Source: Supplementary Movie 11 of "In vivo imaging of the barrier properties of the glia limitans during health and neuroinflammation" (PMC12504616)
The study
The authors made a knock-in mouse whose water channel AQP4 carries the red protein mRuby3, marking the glia limitans (the astrocyte layer enclosing brain and spinal cord tissue). They crossed it with VE-cadherin-GFP mice to obtain a "CNS border reporter" and filmed immune cells in living, anaesthetised animals.

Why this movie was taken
To follow CD4 T cells among the compartments at the cord surface in autoimmune neuroinflammation. Female border reporter mice at the peak of active EAE were infused through a carotid catheter with 2D2 Th1 cells labelled with Cell Tracker Deep Red, and the cervical spinal cord was imaged by two-photon microscopy through a window. Red: AQP4-mRuby3. Green: VE-cadherin-GFP, at junctions of vessel endothelium and leptomeningeal cells. Blue: probably second harmonic signal from collagen. White: probably the Th1 cells; no colour key is available for this movie. Single panel. Labels: SAS, subarachnoid space; BV, blood vessel lumen. A cyan arrow is added in some frames. Printed clock runs from 0 to 25 min 40 s; scale bar 10 µm. View orientation is not stated.

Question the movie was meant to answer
Where are the labelled T cells relative to the marked structures, and how, if at all, does their position change over time?

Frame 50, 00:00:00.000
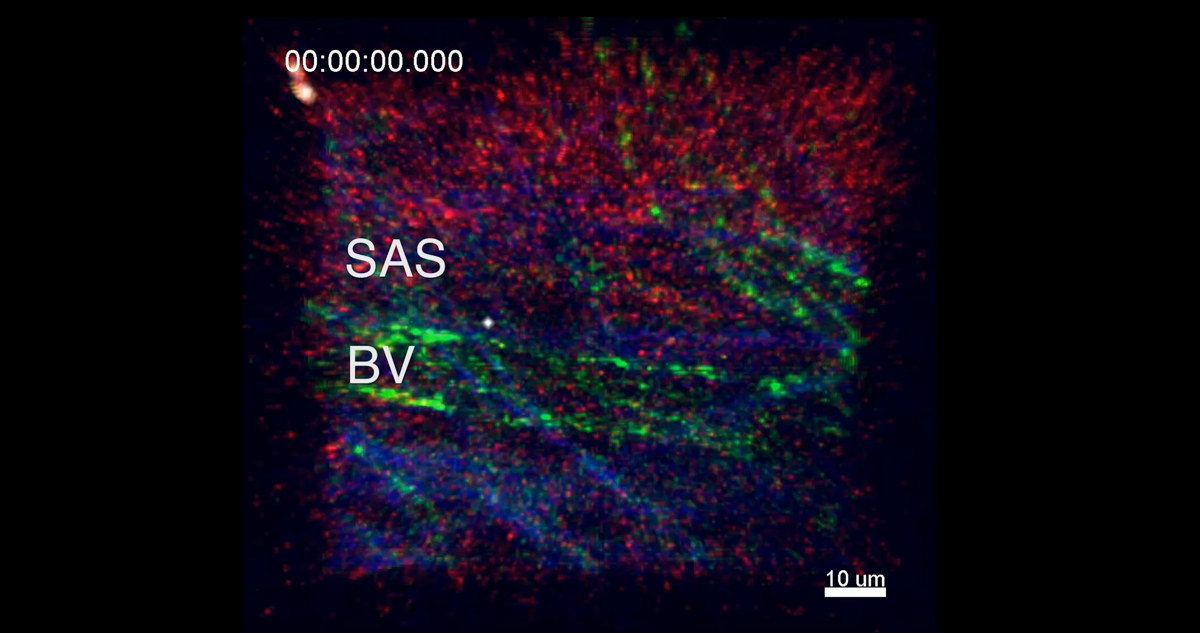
The cervical cord surface is layered. Astrocyte endfeet rich in AQP4 form the glia limitans that closes off the cord tissue, and outside it lies the fluid-filled subarachnoid space (SAS), crossed by vessels and bounded by leptomeningeal cells. The opening title says the movie follows a 2D2 Th1 cell leaving a pial vessel. Here AQP4-mRuby3 is densest in a broad band on one side of the SAS, marking the astrocyte border. VE-cadherin-GFP traces two bright, roughly parallel lines flanking the vessel lumen, fitting endothelial junctions in its walls. Pial cells also carry VE-cadherin and the pia covers vessels in the SAS [PMC10511632], so the fainter strands could be either. The fibrous signal is probably collagen, but dura, subpial space and SAS trabeculae all give it [PMC10511632], so it does not locate the outer meninges. The marker grains are drawn out along the line of sight, so layers at different depths overlap in this view.

In health, these barriers strictly limit T-cell access to the cord. In EAE, myelin-specific Th1 cells such as 2D2 are known to adhere to inflamed endothelium, cross it, and be reactivated by antigen-presenting cells before invading the tissue. The movie tests which compartments they occupy and whether they cross between them.

At the start, probable Th1 signal is sparse: one larger body at the margin of the AQP4 band, near the corner of the imaged volume, and a spot by the vessel wall facing the SAS. That spot, about 2 µm wide and as sharp as a single image point, is too small for a whole T cell. It may be a fragment or only detector noise.

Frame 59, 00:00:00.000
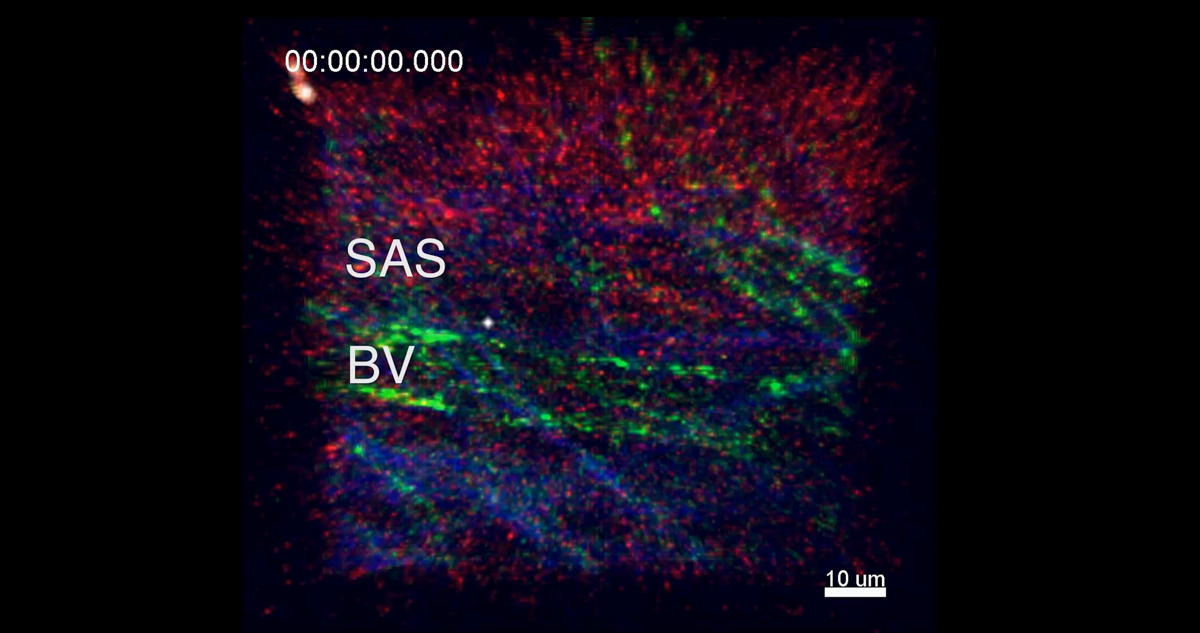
No biological time has passed: the clock still reads zero, and the probable Th1 signals, the vessel's VE-cadherin junctions and the AQP4-rich astrocyte border are all unchanged. This is the same recorded moment held on screen, so the stillness of the spot by the vessel wall cannot be read as firm adhesion, nor that of the larger body at the margin of the AQP4 band as arrest there. T cells crawling on or near inflamed CNS vessels typically move several micrometres per minute in other studies, so movement should become measurable once the clock advances.

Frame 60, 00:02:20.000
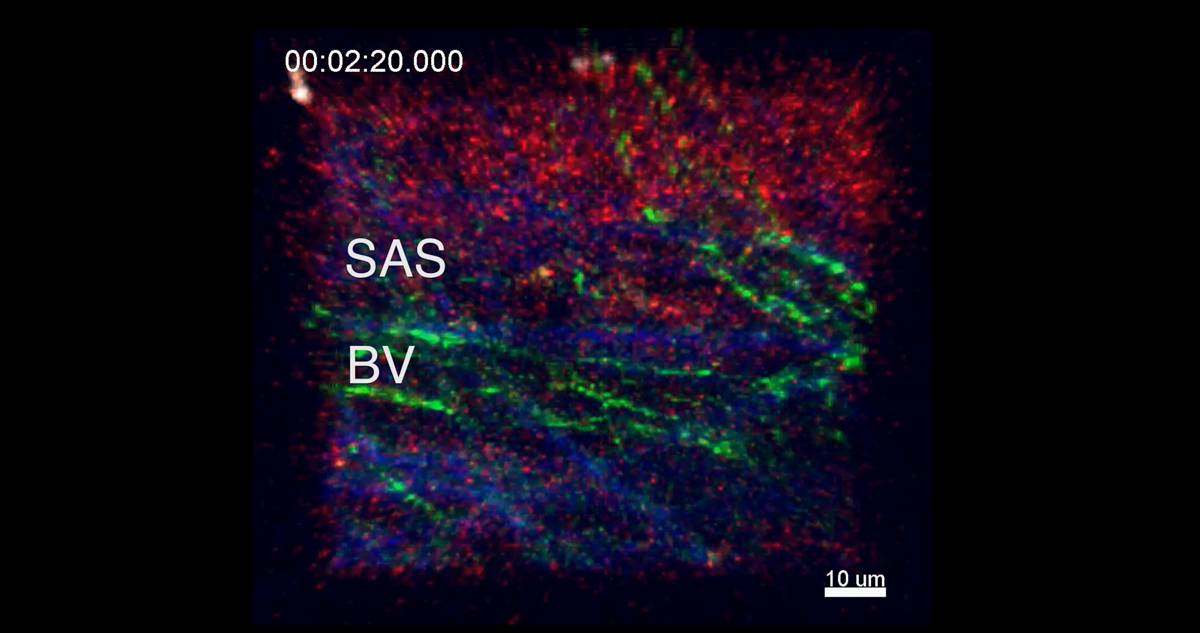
The probable Th1 signals differ in behaviour over these 140 seconds. The larger body at the margin of the AQP4 band stays within about a micrometre of its place, keeping a short extension, so it is probably held there by adhesion or a contact, though two time points cannot prove arrest and it lies at the corner of the imaged volume.

The small, sharp spot beside the vessel wall has gone. Because it filled only about one image point at one time point, its loss could be noise as easily as a fragment leaving, so it says nothing firm about T-cell adhesion. A broader, dimmer speck about 2 µm wide, overlapping AQP4-mRuby3 signal, now lies in the SAS about 12 µm away. It looks unlike the spot, and nothing links the two.

Two faint, probably Th1 signals about 4 µm apart appear at the far edge of the AQP4 band, perhaps cells entering the imaged volume. The VE-cadherin lines flanking the lumen and the AQP4 band keep their arrangement, and no cell is seen crossing either.

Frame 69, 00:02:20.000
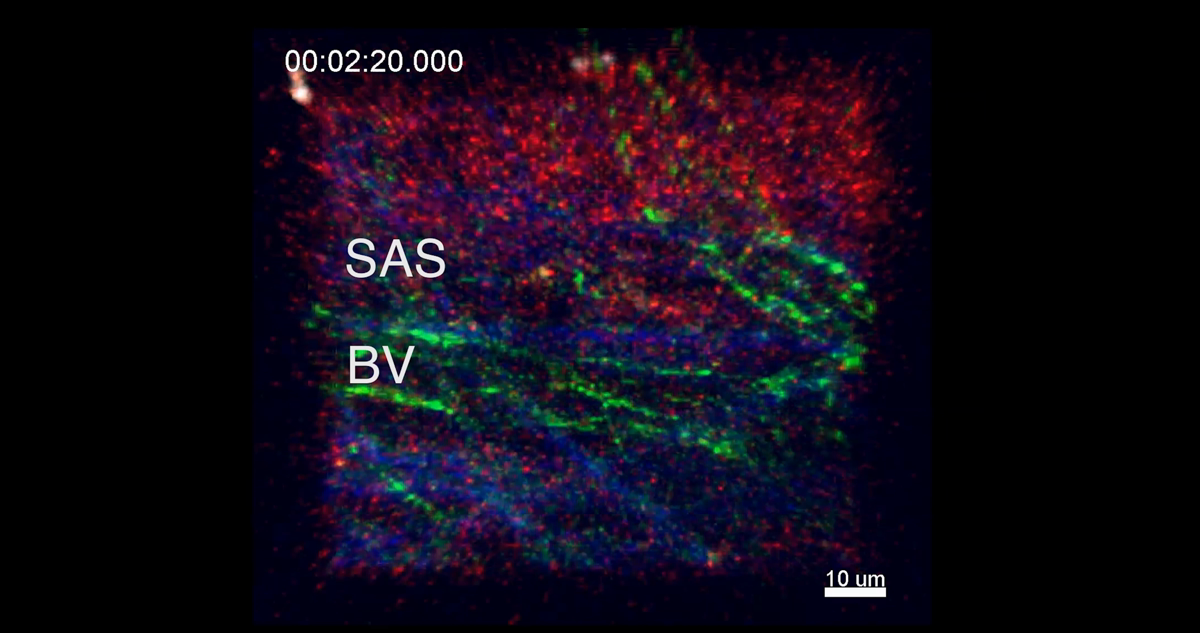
The clock still reads 2 min 20 s, so no biological time has passed. The probable Th1 signals, the VE-cadherin junctions along the vessel and the AQP4-rich astrocyte border are the same recorded moment held on screen. The stillness of the larger body at the margin of the AQP4 band therefore adds nothing to the case for arrest, and the paired faint signals at the band's far edge cannot yet be called arriving cells.

The speck in the SAS also remains unidentified. Its overlap with AQP4-mRuby3 signal could mean a T cell or fragment lying in line with astrocyte endfeet at another depth, or an autofluorescent particle or phagocyte, which are common in inflamed meninges. Displacement at the next recorded time would favour a motile cell, though an immobile speck could still be a T cell held by a contact.

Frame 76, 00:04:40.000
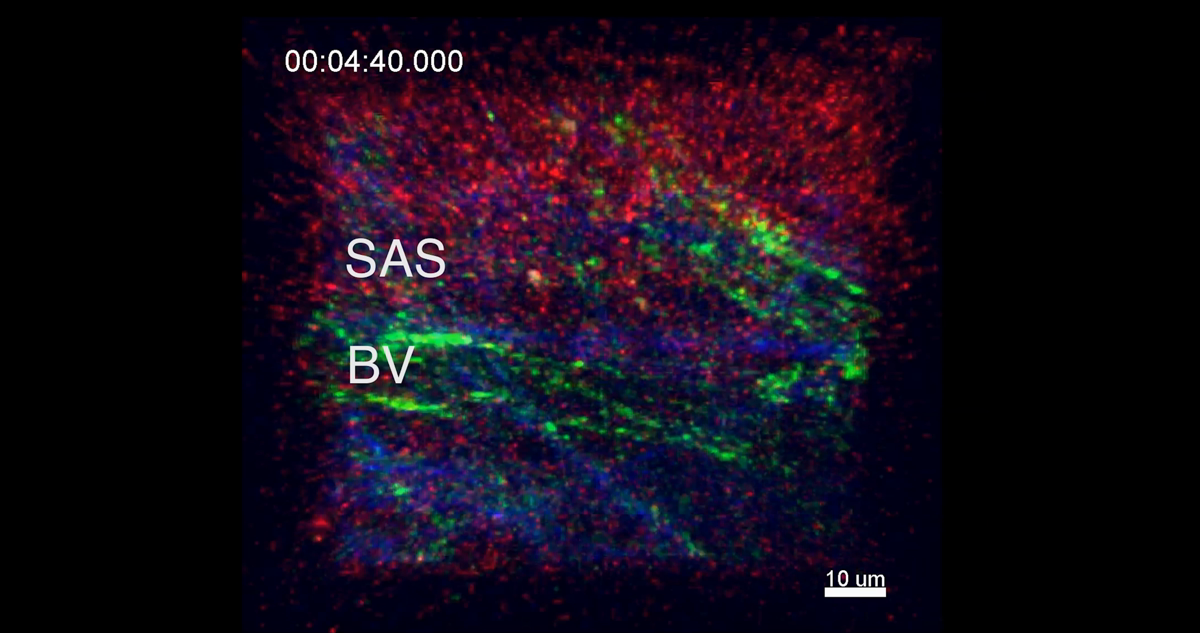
The marked structures did not all stay put during these 140 seconds, so cell positions need care. The vessel's VE-cadherin lines and the nearby collagen moved only about 1 µm. Near the far edge of the AQP4 band, however, a VE-cadherin patch and a single faint, probably Th1 signal now lie about 10 µm closer to the SAS, at a spacing similar to that between the earlier pair and their neighbouring strands. If these are the same structures, breathing or cord movement probably shifted this side, perhaps mostly in depth, and carried them together, so this is not evidence of crawling.

The larger body at the AQP4 margin is no longer seen. It lay at the corner of the imaged volume, so the same shift could have taken it out of view. Its loss cannot be read as detachment or migration.

The speck in the SAS is sharper and only about 2 µm from its previous place, little more than nearby collagen shifted. It may be a loosely confined cell or fragment, or a stationary phagocyte. A second faint speck has appeared nearer the vessel. The lumen keeps its VE-cadherin boundaries, and no crossing is visible.

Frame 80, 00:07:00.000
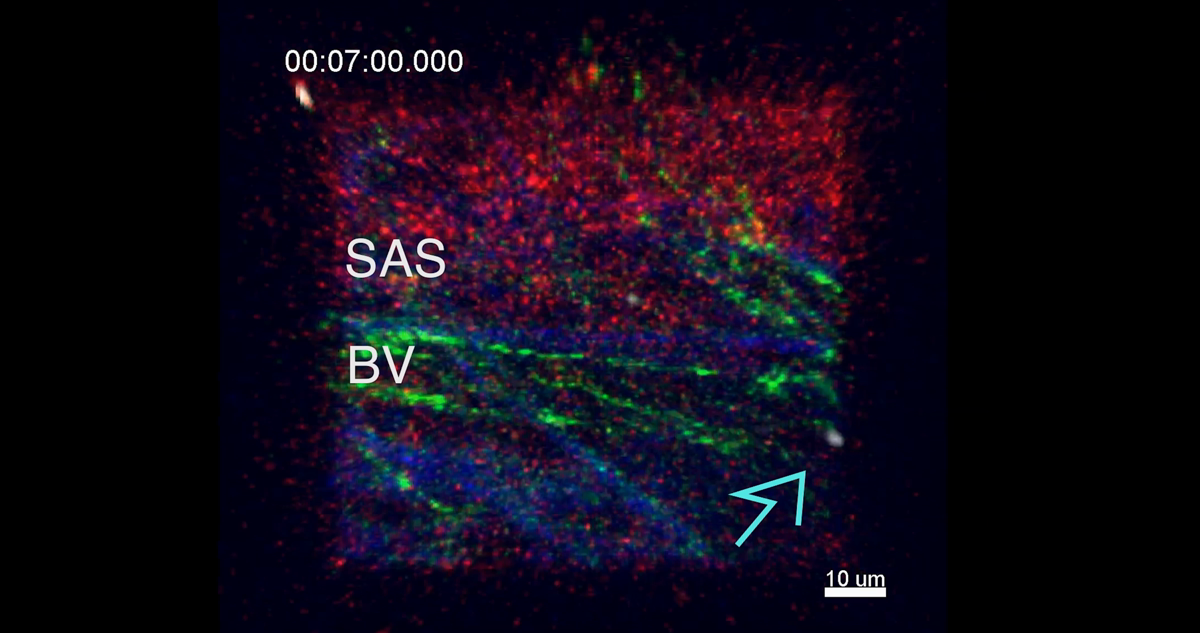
A probable Th1 cell has now appeared at the far end of the labelled vessel, marked by the arrow. The VE-cadherin lines, if continued, would place it between the two walls, closer to the wall away from the SAS. It could be a cell arriving in the bloodstream and catching on inflamed endothelium, or one crawling just outside the vessel. Only about 3 µm of it shows at the edge of the imaged volume, so most of the cell may lie outside. Its later path relative to the endothelium should help separate these options.

In the SAS, the first speck has gone, while the one nearer the vessel lies about 1 µm from its previous place, so it has barely moved. The elongated body at the outer corner of the astrocyte border, with overlapping AQP4-mRuby3 signal, is visible again within about 1 µm of where it lay at 0:00 and 2:20. It was therefore probably stationary and out of the imaged volume at 4:40. Whether it is a T cell or an autofluorescent phagocyte is uncertain.

VE-cadherin patches beyond the AQP4 band again lie farther from the SAS, which fits tissue movement rather than remodelling. No crossing is visible.

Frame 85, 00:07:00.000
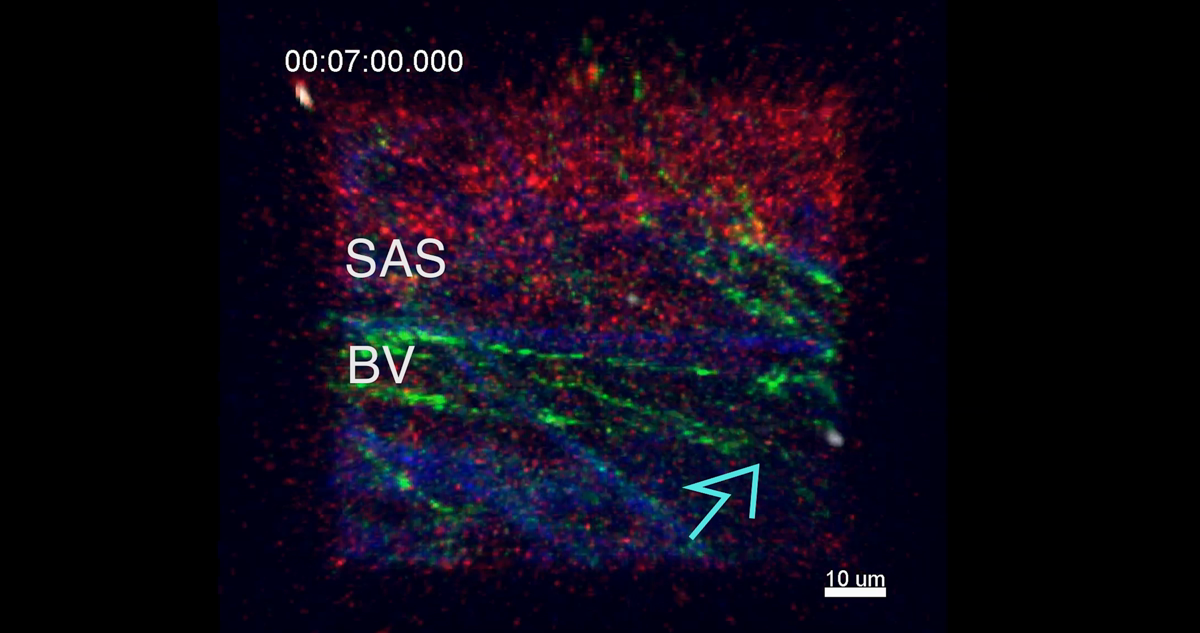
No biological time has passed: the clock still reads 7 min. The probable Th1 cell at the far end of the vessel, the speck in the SAS, the VE-cadherin junctions and the AQP4-rich astrocyte border are all unchanged. Only the authors' arrow has moved, about 8 µm back along the vessel. It may anticipate the cell's next position, but it is not evidence that the cell has moved.

The cell's shape does offer a clue. It is compact rather than drawn out into a streak, so it was probably slow or stationary while it was scanned. A T cell carried freely in blood usually travels far too fast to be recorded this way. That makes a cell held on the endothelium, or one outside the vessel, more likely than one passing in the flow, although this image cannot separate those two. In other studies, T cells crawl on inflamed CNS endothelium at several micrometres per minute, so a crawling cell could shift by 10 µm or more by the next recorded time.

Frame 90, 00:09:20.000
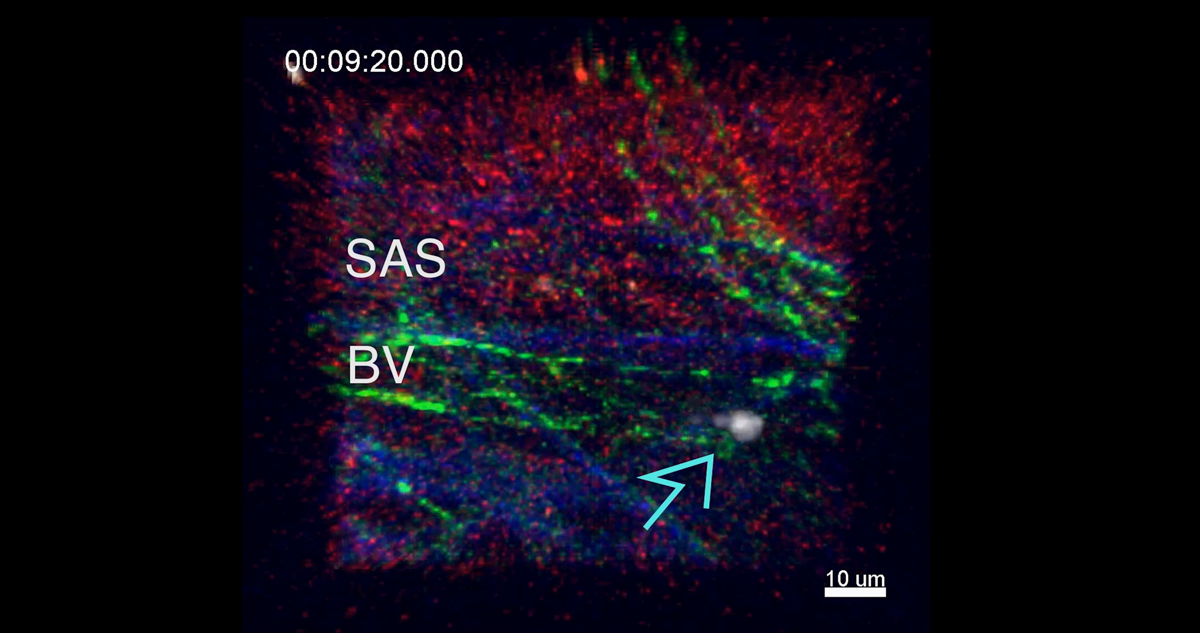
The probable Th1 cell is now well inside the imaged volume and is most likely crawling along the vessel. It lies about 15 µm from where its edge first showed. That implies roughly 6 µm/min, though the earlier glimpse was partial, so the rate is approximate. 2D2 T cells crawling in cervical cord vessels during EAE were reported at 8 to 15 µm/min [PMC5387098], and sampling every 140 seconds misses detours, so the true speed could be higher. Nearby VE-cadherin junctions and collagen shifted far less, so tissue movement cannot explain it.

The cell has a rounded body about 6 µm across with a short, thin extension pointing the way it has travelled. This fits a polarised T cell pushing a protrusion ahead by actin assembly, probably using integrins to grip inflamed endothelium.

It lies between the VE-cadherin lines, nearer the wall away from the SAS. This favours crawling on the luminal surface, but a cell above or below the vessel could look the same. Flow direction is unknown.

In the SAS, one speck has moved only about 2 µm. A second faint one lies within 2 to 3 µm of the place a speck held at 2:20 and 4:40, so it is probably a resident object seen intermittently rather than a new arrival. Neither behaves like the crawling cell, and no crossing is visible.

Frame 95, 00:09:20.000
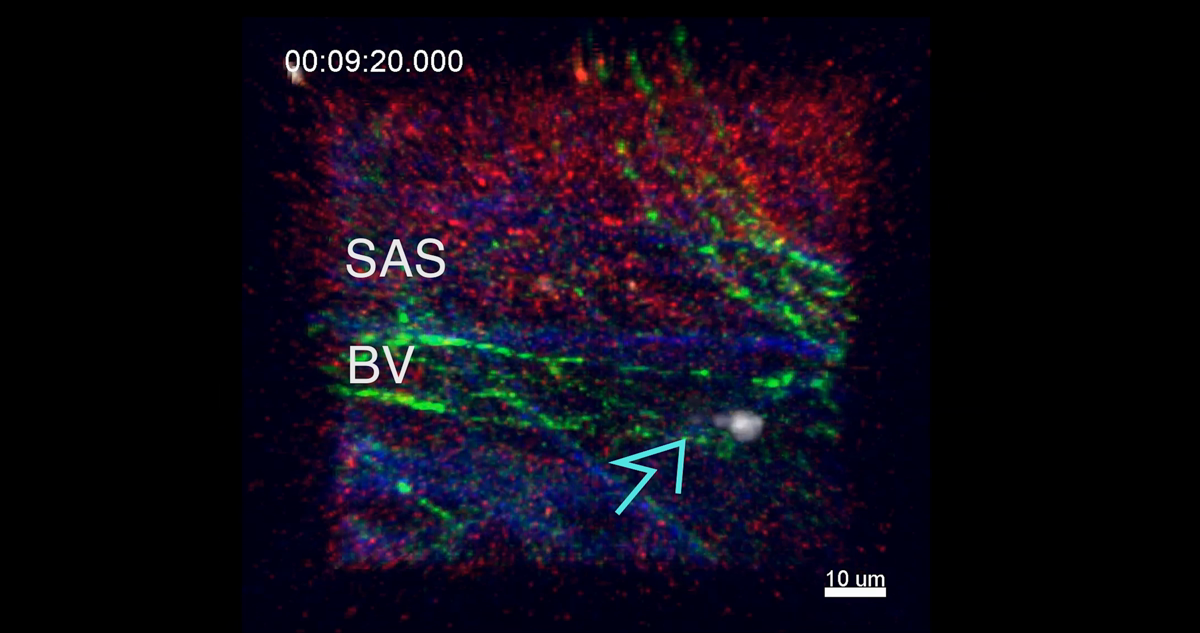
No biological time has passed: the clock still reads 9 min 20 s, and the probable Th1 cell, the VE-cadherin junctions and the AQP4-rich astrocyte border are all unchanged. Only the authors' arrow has shifted, about 5 µm along the vessel, so this adds nothing to the estimate of crawling speed.

The held image does allow a second look at the cell's polarity. The short extension is continued by a much fainter patch a few micrometres farther along, which could be a thin leading process reaching ahead or a separate dim object. My earlier reading of the extension as a protrusion at the front rests on a single displacement. Crawling T cells often have a broad front and a narrow trailing uropod, so the extension could be a tail if the cell has just reversed. Continued movement in the same direction at the next recorded time would support the leading protrusion, while a return toward the vessel's far end would support the uropod.

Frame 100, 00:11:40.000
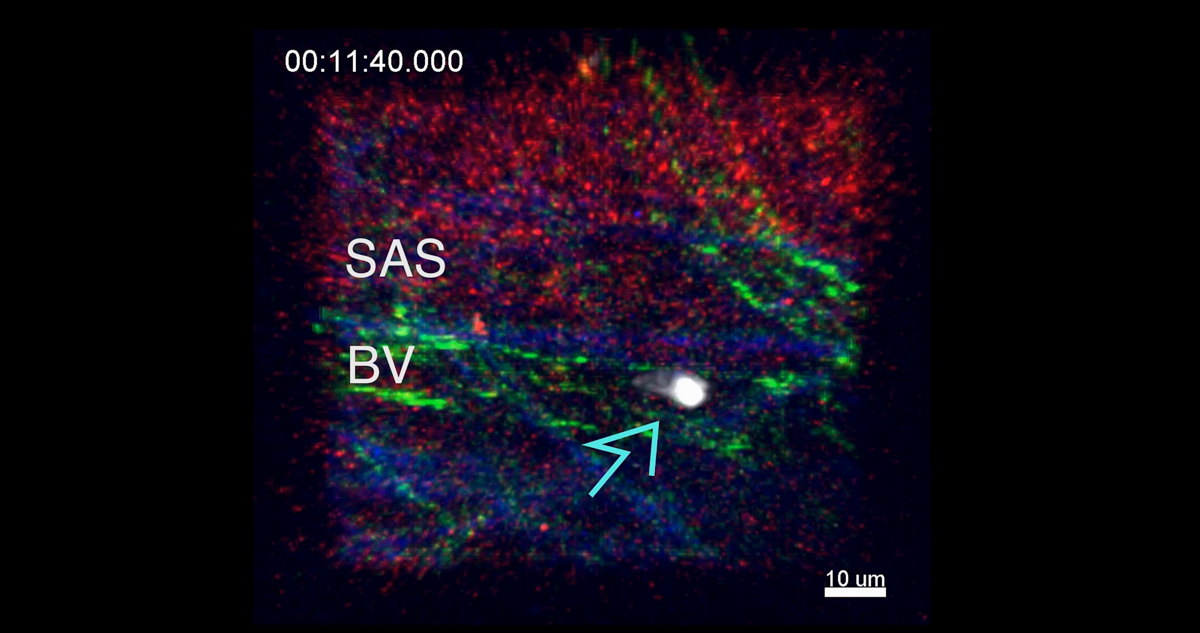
The probable Th1 cell keeps crawling the same way along the vessel, covering about 10 µm in 140 seconds, or roughly 4.5 µm/min, while nearby VE-cadherin junctions barely move. Its extension still points ahead and is now a broad, dim process about 6 µm long. This supports a leading protrusion, probably driven by actin assembly, and weakens the uropod alternative.

The cell has also moved sideways by 5 to 6 µm, from the side away from the SAS to near the SAS-facing wall. It still appears between the VE-cadherin lines, so it could be crawling around the inner endothelial surface, although a path over the outside of the vessel would look similar. Its brighter body probably means it lies better within the imaged depth, since a loaded dye should not increase.

The earlier SAS specks have gone. A small signal overlapping AQP4-mRuby3 now lies by the SAS-facing wall, but may not be a T cell. No crossing is visible.

